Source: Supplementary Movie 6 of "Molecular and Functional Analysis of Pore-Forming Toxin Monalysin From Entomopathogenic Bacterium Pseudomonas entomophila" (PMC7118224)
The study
The authors purify the toxin Monalysin from the insect-infecting bacterium Pseudomonas entomophila, cut it with trypsin to get the active form, test its toxicity and pore formation, and image single molecules in liquid by high-speed atomic force microscopy (AFM).

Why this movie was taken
It belongs to tests of whether the force of the AFM tip itself affects the toxin. The sample is trypsin-treated (active) Monalysin in solution, with no cells; the support is probably bare mica in PBS buffer, but the caption does not say. The tip taps harder than usual: the set-point to free amplitude ratio is 0.60, against about 0.9 in ordinary imaging (lower means more force). Single panel. There is no fluorescent marker: colour shows height, dark is low and bright is high, over a 0-15 nm scale. The field is 200 x 200 nm (100 x 100 pixels scanned), 330 ms per frame; the printed clock runs from 0.00 to 66.33 s.

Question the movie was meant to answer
Does tapping with a strong force change the active Monalysin molecules over about a minute, and if so, how?

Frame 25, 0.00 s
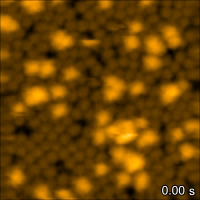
Monalysin is a β-barrel pore-forming toxin that *P. entomophila* makes as an inactive pro-form, a complex of about 18 subunits in solution that becomes fully active when its N-terminus is cut (PMC3182943). Structural work describes two nine-subunit rings stacked face to face, tied together by their pro-peptides. Trypsin removes that restraint, so the rings can separate and, on a host membrane, insert a barrel that kills insect gut cells. With no cells and probably no lipid here, we see soluble assemblies adsorbed to a support, probably mica. The hard-tapping tip now tests how firmly these assemblies hold to each other and to the surface.

At the start, the toxin forms a crowded carpet of rounded particles, packed about 13-14 nm apart and reading about 4 nm high, probably single-ring discs, broken by low gaps that likely expose the support. About thirty taller particles and clusters stand on or among them. Most read 8-9 nm, about twice the carpet height, so they are probably two discs high: restacked discs, uncleaved double rings or small aggregates, which height alone cannot separate. No central pore or subunits are resolved.

The carpet looks stably packed, but some of the taller material is loosely held: one particle appears as a flat slice only a few scan lines deep, as though it moved or detached mid-scan. Whether the tip caused that cannot be told from one frame.

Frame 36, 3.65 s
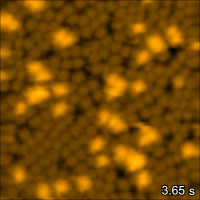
The taller Monalysin assemblies are coming loose while the layer beneath them holds. The first loss is the largest: the tall heap above the lower central cluster, reaching about 12 nm at the start, is mostly gone within one or two scans, leaving smaller units of ordinary tall height. At least half a dozen more losses follow in under four seconds. One near the upper group was smeared along the scan lines before it disappeared, as expected for a weakly bound particle moving while it is scanned. The large cluster at the right persisted until about 3 s, then was lost almost whole within two scans, leaving one small particle.

Carpet-height discs now occupy these sites, so the clusters probably sat on top of the carpet, though neighbours could have slid in. Other tall particles shift or regroup, and one appears at the right edge, so lateral movement and re-adsorption also occur.

The carpet's low gaps move and change shape, showing that its discs are packed but still mobile. Its slightly greater apparent height is probably a shift in the height reference. Tip force is a likely cause of the losses, but spontaneous detachment is not excluded without the gentle-tapping comparison.

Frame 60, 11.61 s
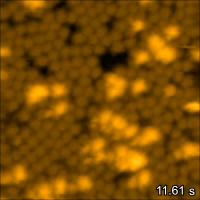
Tall Monalysin assemblies keep leaving, now in steps. The upper-left cluster is cut down to a thin slice at 7.6 s and is gone at 8.0 s. In that same scan the upper-right group gains a large member about 100 nm away, so the cluster was probably carried across and recaptured, though identity cannot be followed between scans. The paired cluster below it loses one half by 6.3 s and the other by 11.6 s, and the corner cluster shifts sideways before vanishing. Break-up in pieces suggests weak contacts between assemblies. Carpet-height discs occupy the vacated sites, from beneath or by sliding in.

Another tall particle joins the central chain by 5 s, probably also recaptured or newly adsorbed.

The carpet is less secure than "holds" implied: a gap above the central cluster widens, partly fills, then reopens across several discs' width. Disc loss or pooling of small gaps would both do this. Elsewhere the discs stay round and packed.

The faint lower-left shoulders now on nearly all tall particles in the lower half probably reflect a changed tip, perhaps from picked-up toxin, not spreading.

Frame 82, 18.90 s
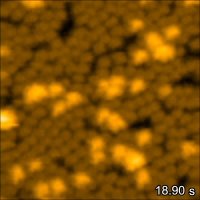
The Monalysin layer has passed from rapid loss to slower turnover: most tall assemblies left after 12 s stay in place, so they are probably the more firmly anchored fraction. Losses still occur. A right-edge particle is gone in the scan after 11.6 s, and another smears along the scan before vanishing by 16.6 s. After 18.2 s the central chain loses its lowest member and the neighbouring assembly shrinks, while the gap beside them widens.

Toxin also arrives. A particle caught as a streak at 17.6 s settles beside the left-hand group, the central cluster gains a piece, and a small particle lodges near the lower-left edge. Recapture of dislodged toxin is likely, though fresh adsorption is possible.

Around 17.6-17.9 s the tip itself changes: nearly all tall particles look doubled and offset to one side, and the carpet gaps seem to close. A very tall object then shows at the right edge at 17.9 s, the image is normal again by 18.2 s, and a very tall assembly stands at the left edge from 18.6 s. The tip may have picked up toxin and shed it again, so the doubling and the closed gaps are not changes in the toxin.

The large carpet gap stretches and then breaks into narrow clefts, while another lengthens near the top. Discs probably slide and share free space, so gap area alone does not measure disc loss.

The lower-left shoulders had already vanished together by the scan at 11.9 s, supporting a tip effect.

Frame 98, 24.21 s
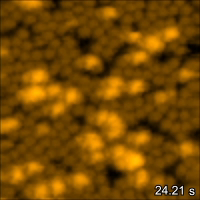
The tall Monalysin assemblies are now mainly being redistributed, with gains at least balancing losses. The most lasting change is a gain: a tall unit streaks onto the upper side of the left-hand group at 21.2 s, is settled by 21.6 s and stays, so existing toxin can hold new toxin even under hard tapping. Another lodges alone near the right edge at about 20.2 s, and the pair left of the lower cluster takes on a streaked load at 23.9 s.

Other material is only passing. The central cluster's left piece loosens at about 20 s, shifts along the cluster's edge and leaves. A tall particle appears above it at 21.2 s, breaks into streaks, and one stands nearby at 24.2 s. Around 21.2-21.6 s the particle beside the central gap vanishes just as the neighbouring chain gains a member, perhaps by a short hop, and its site is refilled by 23.2 s. Such exchanges favour recapture of dislodged toxin, though identities cannot be followed between scans.

Tall units also come apart. The very tall left-edge assembly drops to ordinary tall height by 19.9 s, probably losing its upper part. The largest upper-right member is cut off mid-scan at 21.6 s, and a gap opens at its site. Unlike the earlier carpet-topping cluster, it may have reached the support or taken a disc with it.

Gaps keep closing and reopening, so the carpet remains fluid. Left-side shoulders have returned on many particles, probably another tip change.

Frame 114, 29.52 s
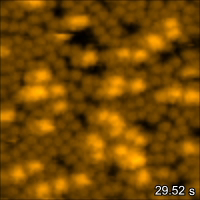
The tall Monalysin assemblies keep trading places, and new captures now at least match losses. By 25.2 s the top particle is gone and the smallest upper-right member vanishes just as one appears beside its lower neighbour, probably another short hop. A particle caught as a streak settles where a disc of intermediate height stood, so that partly raised disc may act as a docking site. The upper-right group gains a member by 26.9 s, and the right edge gains one by 27.9 s that grows into a short row.

Anchoring varies: the left-hand group's outer member is cut off at 25.9 s, is back by 26.9 s and is gone by 28.5 s, while its largest units stay put.

At 29.5 s a recently arrived particle is cut off mid-scan and a tall one appears just above, possibly the same particle imaged twice. The neighbouring gap abruptly widens, so carpet discs were probably pushed aside or removed too. Elsewhere discs stay round and gaps still shift, suggesting displacement rather than visible crushing.

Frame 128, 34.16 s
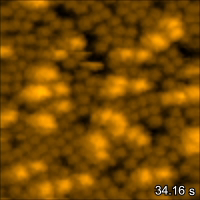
The most persistent tall Monalysin assemblies are still not permanently anchored. The large cluster below centre is intact at 33.5 s, is only a thin slice smeared along the scan lines at 33.8 s, and is gone at 34.2 s. The smear shows it moving while it was scanned, as a push from the tip would do. Round carpet discs and narrow gaps occupy its site, so it probably rested on the carpet, although discs could have slid in. In the same 33.8 s scan the single tall particle at the right edge has become a broad cluster, possibly by recapturing part of this material, but identity cannot be followed.

Smaller exchanges continue. The two particles above the large gap break into streaks and leave by 31.2 s, and at about 31.5 s the bottom pair's second member appears. A unit joining the left-hand group then streaks and disappears as its lower neighbour enlarges, perhaps by merging. The gap-side particle is finally dislodged while two tall ones appear nearby.

Gaps near the top shrink or close by 34.2 s and surviving discs stay round, again favouring displacement and rearrangement over crushing.

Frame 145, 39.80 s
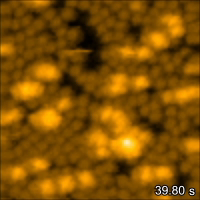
The Monalysin layer now receives a large load in one step, so material on the move includes big aggregates as well as single particles. Between 38.8 and 39.8 s a very tall assembly, its peak near the top of the 15 nm scale, lands over carpet discs beside the central chain, while the broad right-edge cluster shrinks to a smaller remnant. The loss may have supplied the gain, but the left-side shoulders also look weaker, so the tip may have shed carried toxin there.

In the same second, the left-hand group breaks its contacts: its small right-hand member goes and the large unit sits about one disc-width farther out, while a cleft opens beside them. Even long-anchored units can therefore be displaced.

The two tall particles by the upper gap leave earlier, by 35.2 and 37.1 s. Streaks keep recurring there, suggesting toxin passing through without firm attachment, and the gap swings from horizontal to vertical as carpet discs rearrange, still round.

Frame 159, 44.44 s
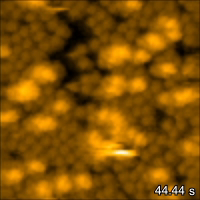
The large Monalysin aggregate that landed beside the central chain never becomes stably attached. It loses most of its extra height by 40.5 s, streaks, rises again to near-maximum by 43.5-43.8 s, and survives at 44.4 s only as a thin slice, with carpet-height discs showing at its site. In between, a tall streak crosses much of the field through the bottom pair at 40.8 s, so toxin was probably dragged by the tip. Repeated loss and regain therefore suggests loosely stacked toxin, or exchange with toxin carried on the tip, rather than one solid complex.

Other assemblies exchange more locally. The unit below the left-hand group streaks repeatedly from 41.5 s and its size fluctuates, while the group's own outer unit stays. A tall load smears onto the upper-right group at 42.8 s and settles there, and another particle lodges nearby. Just after the 40.8 s streak, the bottom pair's left member is missing; its units regroup, and by 43.8 s one remains.

The upper gaps join into a branched cleft. Discs inside it shift between scans yet mostly stay round, so neighbours probably confine them more than the support anchors them. The pointed edges of some may reflect movement during scanning.

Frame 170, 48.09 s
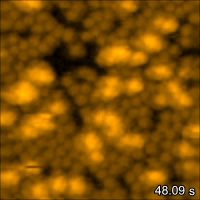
The large Monalysin aggregate finally detaches, showing again that big assemblies can rest on the carpet without being anchored to it. It rebuilds to near-maximum height by 45.8 s, breaks into streaks at 46.4 s and is gone at 46.8 s. Round carpet discs and smaller tall units remain at its site, so its weakest contacts were probably with the toxin beneath. In that same scan a very tall streak crosses near the lower-left edge, about 100 nm away, but does not settle. The aggregate may have been swept or carried there by the tip, though identity is unproven.

Smaller loads do lodge. The particle below the left-hand group broadens through repeated streaking, while the upper-right group loses its lower lobe by 46.4 s and the right edge gains a particle.

The upper clefts merge into a wider opening around a still-round disc, again suggesting carpet rearrangement. The ring-like pattern below it is probably several discs around a small gap, too broad to be one toxin pore.

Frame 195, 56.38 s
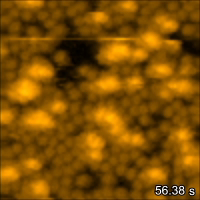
Most tall Monalysin assemblies now stay put, with losses confined to weakly held sites and one clear gain. At the right edge, tall units add one by one from about 49.4 s to 51.1 s, and by 54.1 s three are fused into a column, so toxin again lodges beside toxin already there. The bottom trio goes in sequence: its right member leaves between 52.4 and 53.7 s and the middle one by 55.1 s, while the left stays. Low gaps with a round disc inside open where the right member stood, so its loss may have taken or displaced carpet discs.

Some assemblies rearrange without leaving. The right-hand pair switches between slanted and side-by-side alignment, streaking in between, as if its units pivot on weak contacts. The streaking load below the left-hand group has settled, and a small particle near the lower-left edge persists, so some mobile toxin does lodge there.

In the upper gap, discs appear, streak and shift, supporting confinement by neighbours over firm anchoring. At 56.4 s a tall particle stands near the top, and another starts abruptly beside the upper-right group just after a full-width line, probably a tip disturbance that might have shed or pushed toxin. Carpet discs remain round, without visible crushing.

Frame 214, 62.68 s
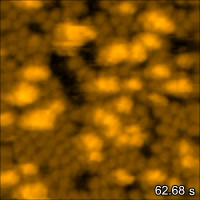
Capture of mobile Monalysin now outpaces loss among the tall assemblies, while the carpet around the upper gap keeps opening. The central chain gains one member by 59.7 s and another above it by 60.7 s, a particle lodges near the bottom by 60.7 s, and the upper-right group thickens from 61.7 s. The left-hand group's lower unit also joins its neighbour through streaking at about 59.7 s. Existing assemblies probably act as docking sites.

The upper gap lengthens into a channel toward the left-hand group. A round disc stands alone inside it at 59.7 s, streaks a second later and is then gone from that spot, while a disc appears on the lower rim, perhaps the same one recaptured. This supports confinement by neighbours over firm anchoring.

By 62.7 s a broad tall load covers the channel's upper end, where a tall particle stood nearby. Its size suggests added toxin, possibly tip-carried, and its streaked lower edge suggests loose attachment. Carpet discs look less distinct, but a blunter tip could explain that without crushing.

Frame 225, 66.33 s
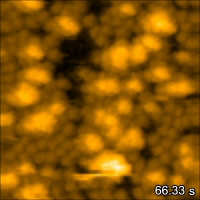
The Monalysin layer ends as it has behaved throughout, with loosely held toxin being displaced and recaptured rather than individual discs visibly deforming. The broad load over the channel breaks into streaks at 63.4 s, including one very tall slice, and only a small remnant is left by 64.0 s, confirming loose attachment. Meanwhile the upper-right group's top unit has become broad and taller by 63.0 s and stays so, perhaps from captured toxin.

The opening below the load holds one round disc, probably the one that partly bridged it before. That disc shifts by about 17 nm, roughly its own width, between two scans, then is gone by 65.0 s, leaving a gap several discs wide. With no neighbours touching it, it moved easily but kept its shape and its height of about 4 nm above the gap floor, so the support seems to hold it weakly.

Toxin also lodges on the upper rim by 65.3 s and beside the gap by 66.3 s. A larger load lands on the lower end of the pair below the central chain at 64.7 s, breaks into streaks, then builds nearly to the top of the height scale, its lower edge cut off mid-scan.

Carpet discs look distinct again, favouring a temporary tip effect over crushing. Strong tapping may drive much of the traffic in tall toxin, but disc sliding need not depend on it: active discs also move and smear between scans in the study's routine movie on mica, whose tapping force is not given. Damage inside the discs is unresolved.

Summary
Trypsin-activated Monalysin, freed from the pro-peptides that tie two nine-subunit rings together in the pro-form (known from other work), appears here as a crowded, mobile layer of round discs packed about 13-14 nm apart and about 4 nm high, probably single rings. Taller assemblies on or among them mostly read 8-9.5 nm, about two discs high. Under hard tapping many tall assemblies left within about 12 s, and their coverage fell from about 19% to 14% of the field, often with carpet-height discs at their sites. At 8.0 s one cluster vanished in the scan in which another group, about 100 nm away, gained a large member. From about 12 to 34 s turnover replaced net loss, and lasting captures began, as on the left-hand group at 21 s. Even a long-lived cluster was smeared and gone by 34.2 s. An aggregate near the top of the 15 nm scale landed by 39.8 s, repeatedly lost and regained height, and was gone by 46.8 s. Toxin then kept lodging, and tall coverage ended near 22%. Meanwhile carpet discs shifted and their gaps joined, low area rising from a few percent to about 8%, and an opening several discs across remained at 66.3 s.

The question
Largely yes for individual discs, partly for the rest. About a minute of strong tapping rearranged active Monalysin but did not visibly alter the discs. Their height stayed near 4 nm above the support, about the same as in the study's routine movie of active toxin on mica, and they stayed round apart from passing tip effects. Tall assemblies detached, broke apart, moved and re-lodged, and the carpet opened: compare 0.00 with 18.90 s for early loss, 33.8 with 34.16 s for the swept cluster, and 48.09 and 66.33 s for the opened carpet and new tall loads. The pro-form behaves differently in the study's force series: at the same set-point its tall layer, about 12 nm, shrank from 98% to 15% of the field in 66 s and uncovered low discs, while at 0.95 it held near 85%. Force can therefore remove tall toxin. What is missing is active toxin at gentle tapping in a matching field. Discs also slide and smear in the routine movie, so smearing alone does not prove the tip pushed them. Subunits and pores were unresolved, so subtler damage cannot be judged.

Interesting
First, tall toxin is about twice disc height and repeatedly lodged on or beside other toxin. Activated discs may keep a weak affinity for each other, perhaps through the faces paired in the pro-form, though uncleaved double rings or aggregates could also be tall. Confidence is low to moderate; gels checking cleavage and interface mutants would test this.

Second, the carpet behaved like a crowded two-dimensional fluid. A disc isolated in a gap moved about 17 nm between scans and vanished around 64 to 65 s, suggesting that neighbours confine discs more than the support holds them. I am confident of the mobility, less of its cause; vary coverage, salt and force, and track discs. Lipid bilayers would show whether insertion stops this.

Third, discs kept their shape and height while contacts between assemblies failed, suggesting that subunits bind more tightly within a disc than discs bind each other. Confidence is moderate; stepped-force, higher-resolution imaging that counts subunits before and after would test it.

Fourth, the tip probably carries toxin. At 17.6-17.9 s tall particles looked doubled and carpet gaps seemed to close, then a very tall object stood at the field's edge and the image recovered. Some apparent captures may be toxin shed by the tip; scanning a clean neighbouring area would test this.

